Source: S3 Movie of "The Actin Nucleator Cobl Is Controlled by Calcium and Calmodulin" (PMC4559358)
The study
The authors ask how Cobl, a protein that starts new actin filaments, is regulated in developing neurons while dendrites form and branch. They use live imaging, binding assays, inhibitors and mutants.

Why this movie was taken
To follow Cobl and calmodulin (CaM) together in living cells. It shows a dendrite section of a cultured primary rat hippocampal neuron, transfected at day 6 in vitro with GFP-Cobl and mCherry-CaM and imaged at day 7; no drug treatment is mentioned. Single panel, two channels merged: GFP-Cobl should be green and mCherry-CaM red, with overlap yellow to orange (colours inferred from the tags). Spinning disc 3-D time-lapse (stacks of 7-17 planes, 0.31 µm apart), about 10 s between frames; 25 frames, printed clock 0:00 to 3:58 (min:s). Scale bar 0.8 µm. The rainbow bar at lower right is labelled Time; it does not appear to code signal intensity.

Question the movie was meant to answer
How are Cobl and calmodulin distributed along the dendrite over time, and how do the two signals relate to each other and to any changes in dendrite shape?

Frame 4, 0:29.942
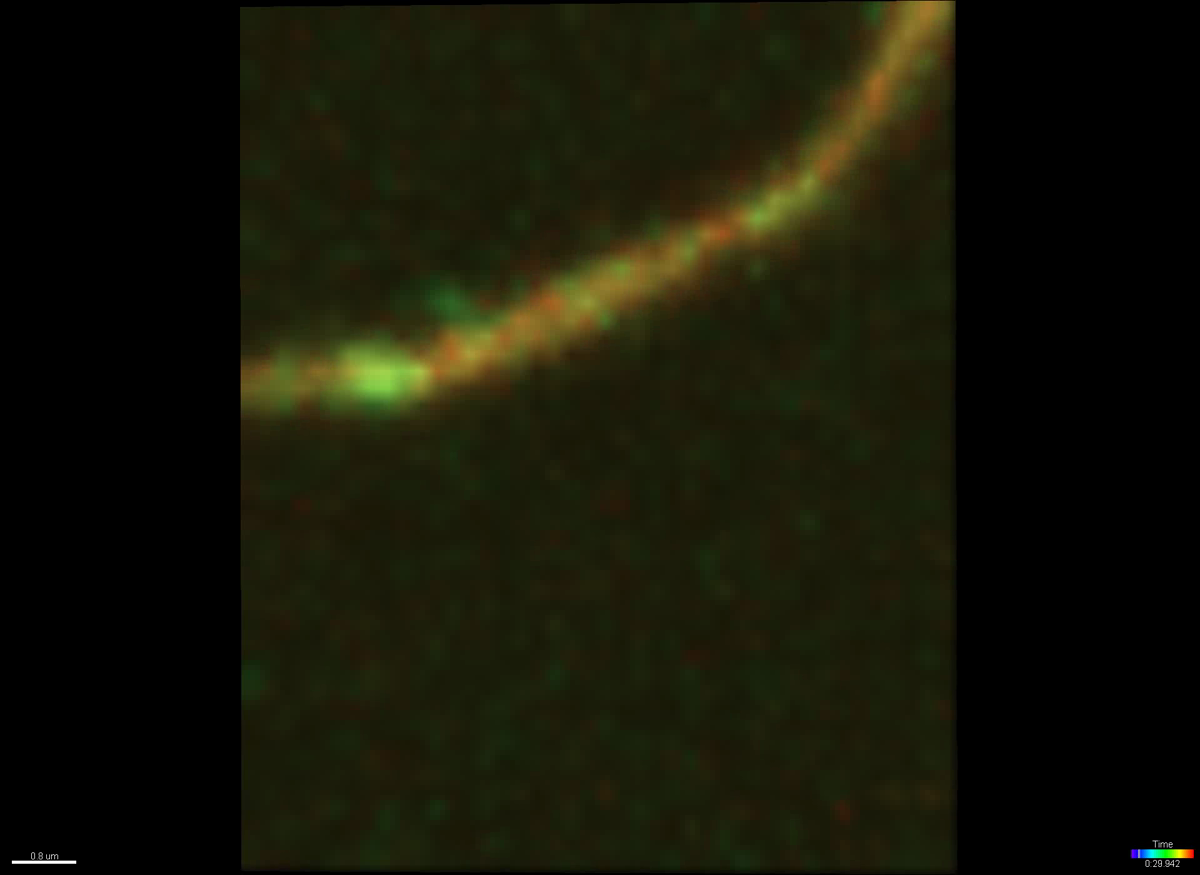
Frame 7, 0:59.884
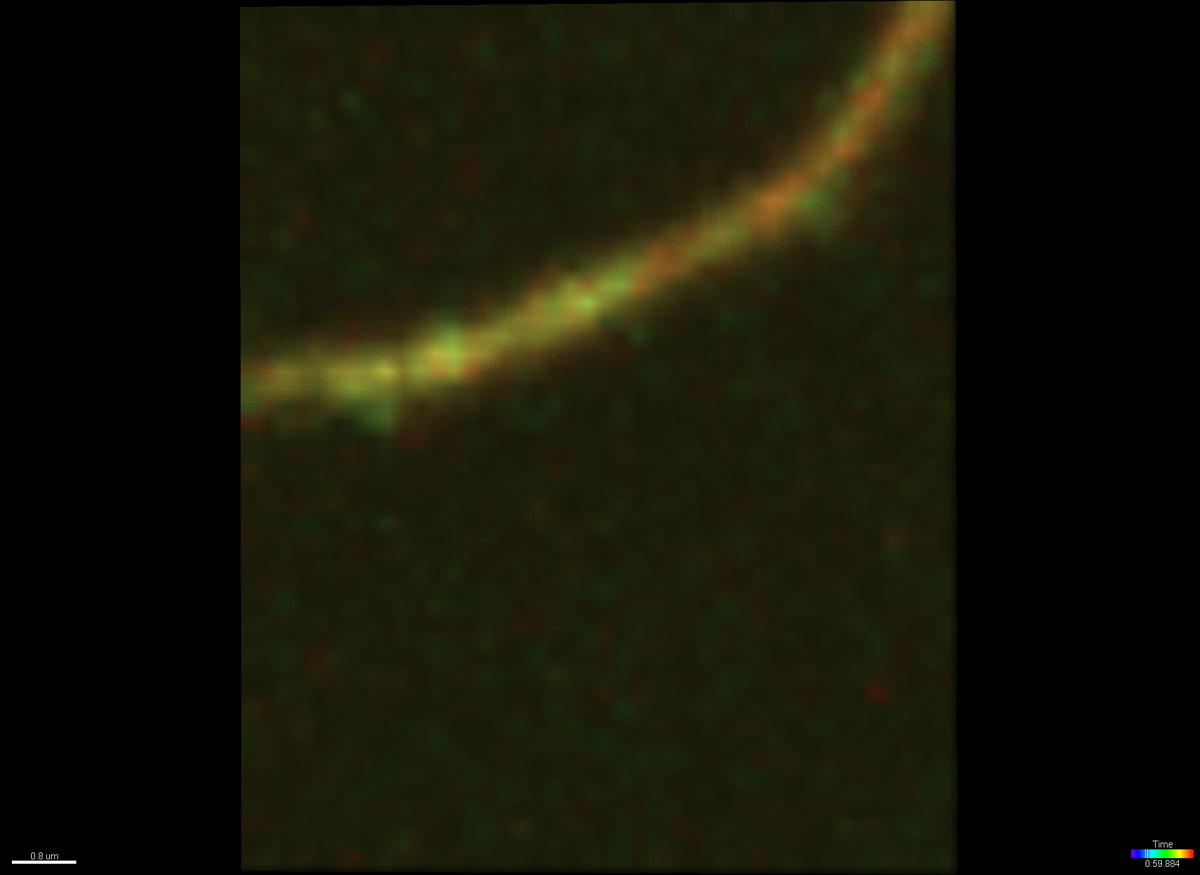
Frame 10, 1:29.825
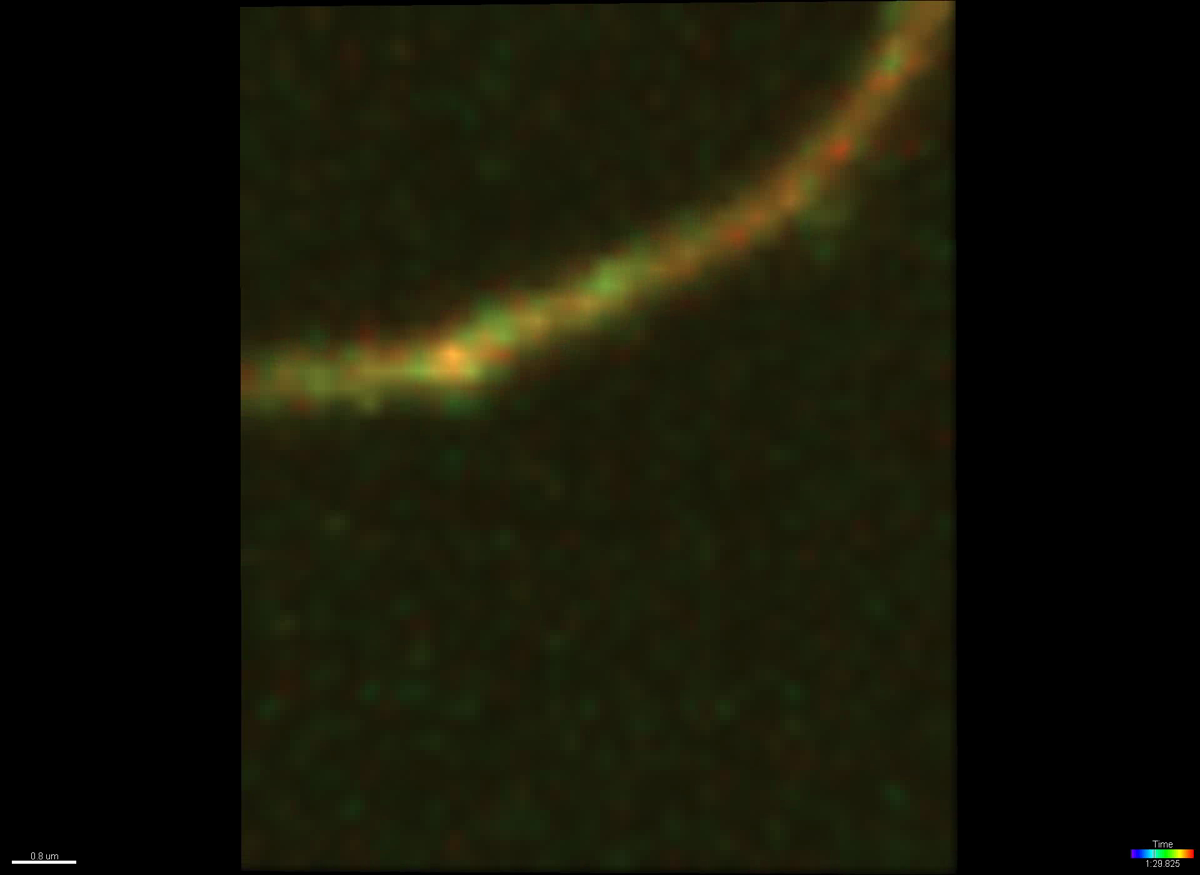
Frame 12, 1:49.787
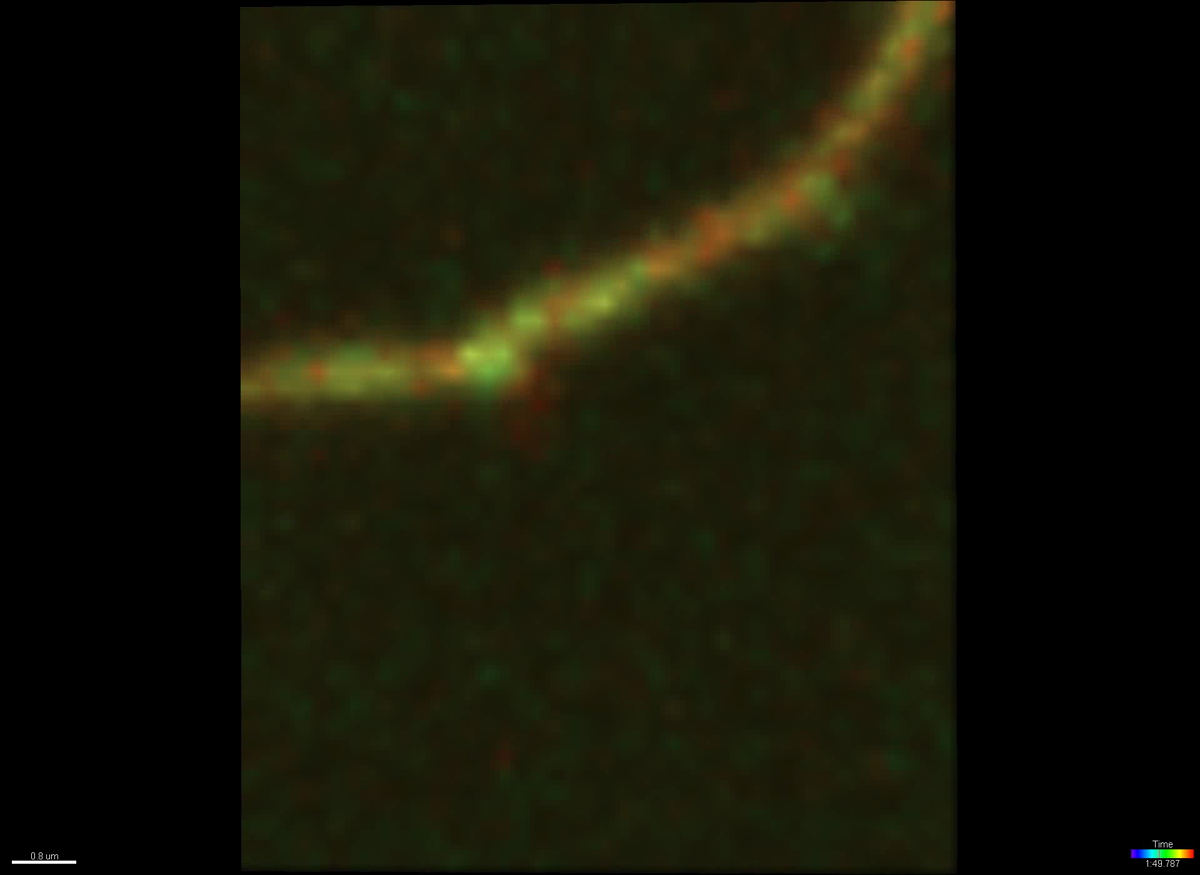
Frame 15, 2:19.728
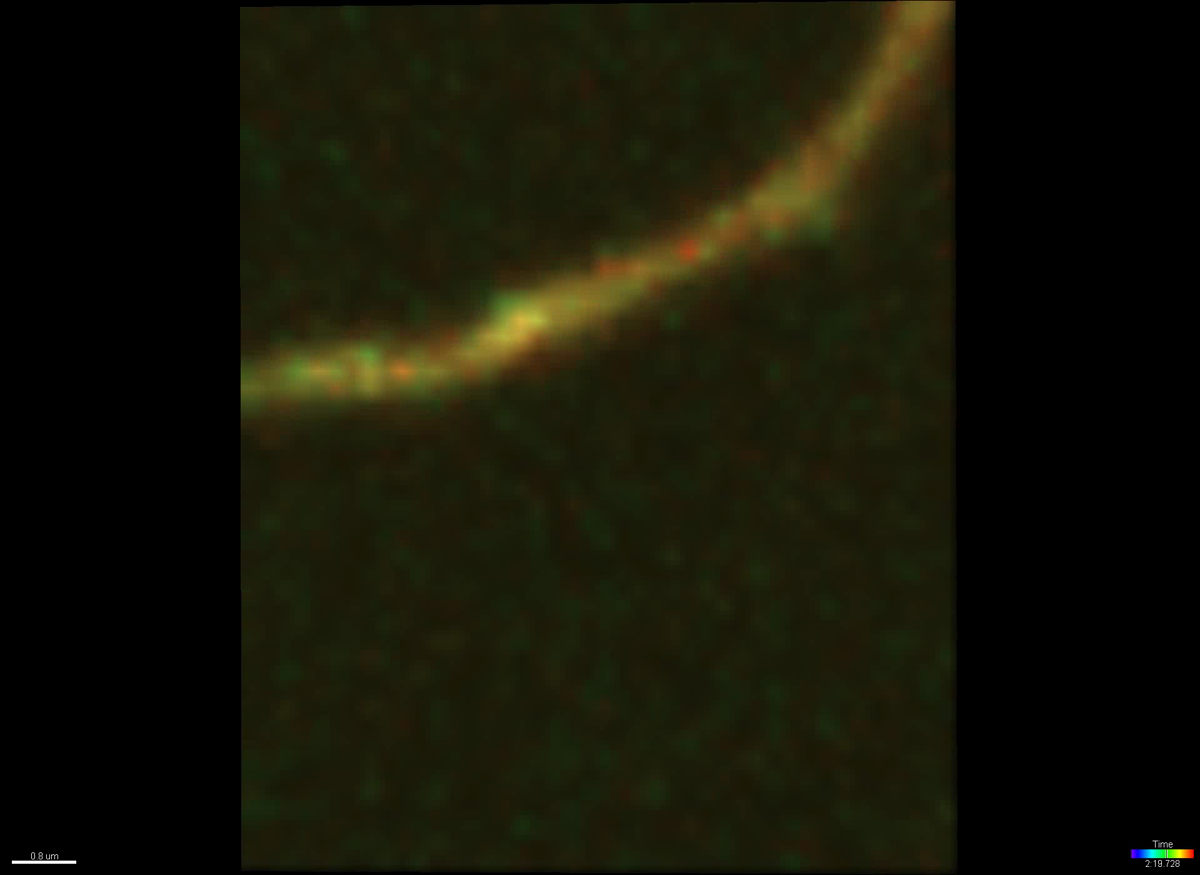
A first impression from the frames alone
Calmodulin peaks about one frame after Cobl at three foci in a row. Seen: focus 1 is Cobl-dominated at frame 4 and mixed and brightest at frame 5. Focus 2 is Cobl-dominated at frames 8-9 and calmodulin-rich at frame 10. Focus 3 is Cobl-dominated at frame 14 and mixed at frame 15. Simple thickening of the shaft should raise both together. Inference: Cobl is captured first and more calmodulin then docks on it, perhaps during a local calcium rise. Averaged data that align only on the protrusion could blur a lag this short. The sample is three events in one dendrite, and focus 2 already held some calmodulin early.

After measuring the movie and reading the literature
Calmodulin's delay behind Cobl is mostly imaging delay
In one growing nerve-cell branch calmodulin seems to brighten a few seconds after the actin-starter Cobl, but at only one of three spots is the peak clearly a frame later, and the red colour also trails the green in both other two-colour movies, even for a plain membrane marker, so the delay probably comes mainly from recording the two colours one after the other.

Dendrites sprout protrusions from spots where Cobl gathers, and calmodulin gathers there too. The reader proposed an order: Cobl first, calmodulin one 10 s frame later, at three spots in a row.

What cannot be tested here comes first: there are no simultaneous two-camera recordings, no tag swap, no untagged-mCherry pair and no calcium sensor. The cause of any lag is therefore inferred.

The spots are real and both proteins are enriched. The stated order holds at 1 of 3. At focus 1 both peak at frame 5, though calmodulin rises late (centroid 1.07 frames later). At focus 2 Cobl peaks at frame 9 and calmodulin at 10, but calmodulin was already raised and the centroid lag is 0.25 frame. At focus 3 peak order depends on the window and the centroids are reversed. A fourth Cobl rise, frames 19-20, has almost no calmodulin. Pooled, calmodulin does trail Cobl (correlation 0.73 at +1, 0.43 at -1), more than a zero-lag model allows.

Is such a lag absent where it should be? No. Red trails green in 3 of 3 two-colour movies: 0.29 frame here, 0.66 for Cobl and LifeAct, 0.55 for Cobl and membrane mCherry, where 13 of 13 blocks are positive. The estimator reads zero on zero-lag data and 0.48 on a synthetic half-frame delay. Position, which needs no recruitment, also lags in the LifeAct movie, in the first half of the pre-drug membrane recording, and at the foci here. It does not lag along the rest of this shaft (P=0.67) or in membrane frames 46-90 (P=0.45), which counts against a simple fixed offset. The Methods list one EMCCD camera, two lasers and Z-stacks; green before red is my inference.

A half-frame offset covers focus 2 and the pooled lag. Focus 1 exceeds it by about half a frame, one event that cannot carry a mechanism. 'Cobl captured first, calmodulin docks later' is not supported, though not excluded. I give the recording offset about 70% as main cause, lowered by the failed position tests.

The paper reports co-enrichment, not this lag; its panels skip the 1:30 frame holding the calmodulin spike. The nearest work, PMC8282341, places maxima of Cobl, calmodulin, Cobl-like and syndapin I at -40 to -25 s before protrusion, overlapping. A caution, inferred: the same offset could inflate the apparent Cobl-before-F-actin delay in S2 Movie. Simultaneous imaging or swapped tags would settle it.

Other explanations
1. Cobl captured first, CaM docks later (reader): about 15% as a real added delay. For: focus 1 keeps about half a frame beyond a half-frame offset; absent position lag outside the foci weakens the artefact account. Against: 1 of 3 foci; focus 2 needs no extra delay, focus 3 is reversed, the frame 19-20 Cobl rise has no CaM follow-up, and CaM was present early at focus 2. No calcium sensor here, so the calcium part is untested.
2. Noise alone: about 5%. Against: pooled asymmetry beats the zero-lag null. For: it suffices for the peak order at any single focus (24-33% of runs).
3. Green signal marks change before red for biological reasons in all three movies (Cobl ahead of CaM, F-actin and membrane): about 10%. For: the paper itself says Cobl precedes F-actin and protrusions. Against: S2 and S4 positions also lag, though Cobl lies off-axis in places, so this is not excluded.
4. Local thickening alone: unlikely; CaM/Cobl gain varies 0.2-0.7 between events and GFP alone is not enriched at initiation sites (Fig 1D). But thickening plus sequential imaging could also give a red delay.
5. Bleaching, repeated frames, bleed-through: slow decline only, no repeated frames, background red-green correlation 0.06. Unlikely.

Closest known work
Nearest: PMC8282341 (eLife 2021, opened at the relevant passages). Same lab measured, in 10 s frames, when syndapin I, Cobl-like, Cobl and CaM peak before protrusion start; maxima average -40 to -25 s, with some overlap; mCherry alone does not accumulate; Cobl-like and syndapin seem slightly earlier than Cobl. It aligns each protein on the protrusion, and the text read does not claim CaM follows Cobl. I did not see its Fig 5D plot.
PMC4559358 (source, opened): same movie, co-accumulation; no lag measured between them.
PMC4559444 (opened at passages, commentary): 'timed correlation' of calcium, CaM and Cobl, no CaM-after-Cobl order.
PMC12098658 (opened at passages on Cobl): JMY, another calmodulin-controlled nucleator.
PMC12516318 (opening of abstract only): Spire at branch sites before outgrowth.
Left as new: at most one event (focus 1) with a delay not explained by a half-frame offset.

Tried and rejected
Peak-frame order as the test: changes with window at focus 3 and arises in 24-33% of zero-lag simulations. Frame-10 CaM spike as sole driver: pooled +1 correlation persists without it. First cross-movie correlation used a wide filter and frame-mean normalisation and gave near-zero S4 correlation in frames 1-95; replaced by frames 1-90 with a local filter, so the S4 figure depends on that choice. There is a large image jump near frames 111-113. S4 after drug: block lags scatter widely from -0.2 to 1.7, not used, and late shaft position gave no clear lag. Position-lag test: 4 of 7 selections positive at P<0.01 or better (main foci, S4 1-90, S4 1-45, S2), main whole shaft P=0.018, main outside foci and S4 46-90 negative; selections overlap. Literature search on sequential-channel lag: nothing relevant.

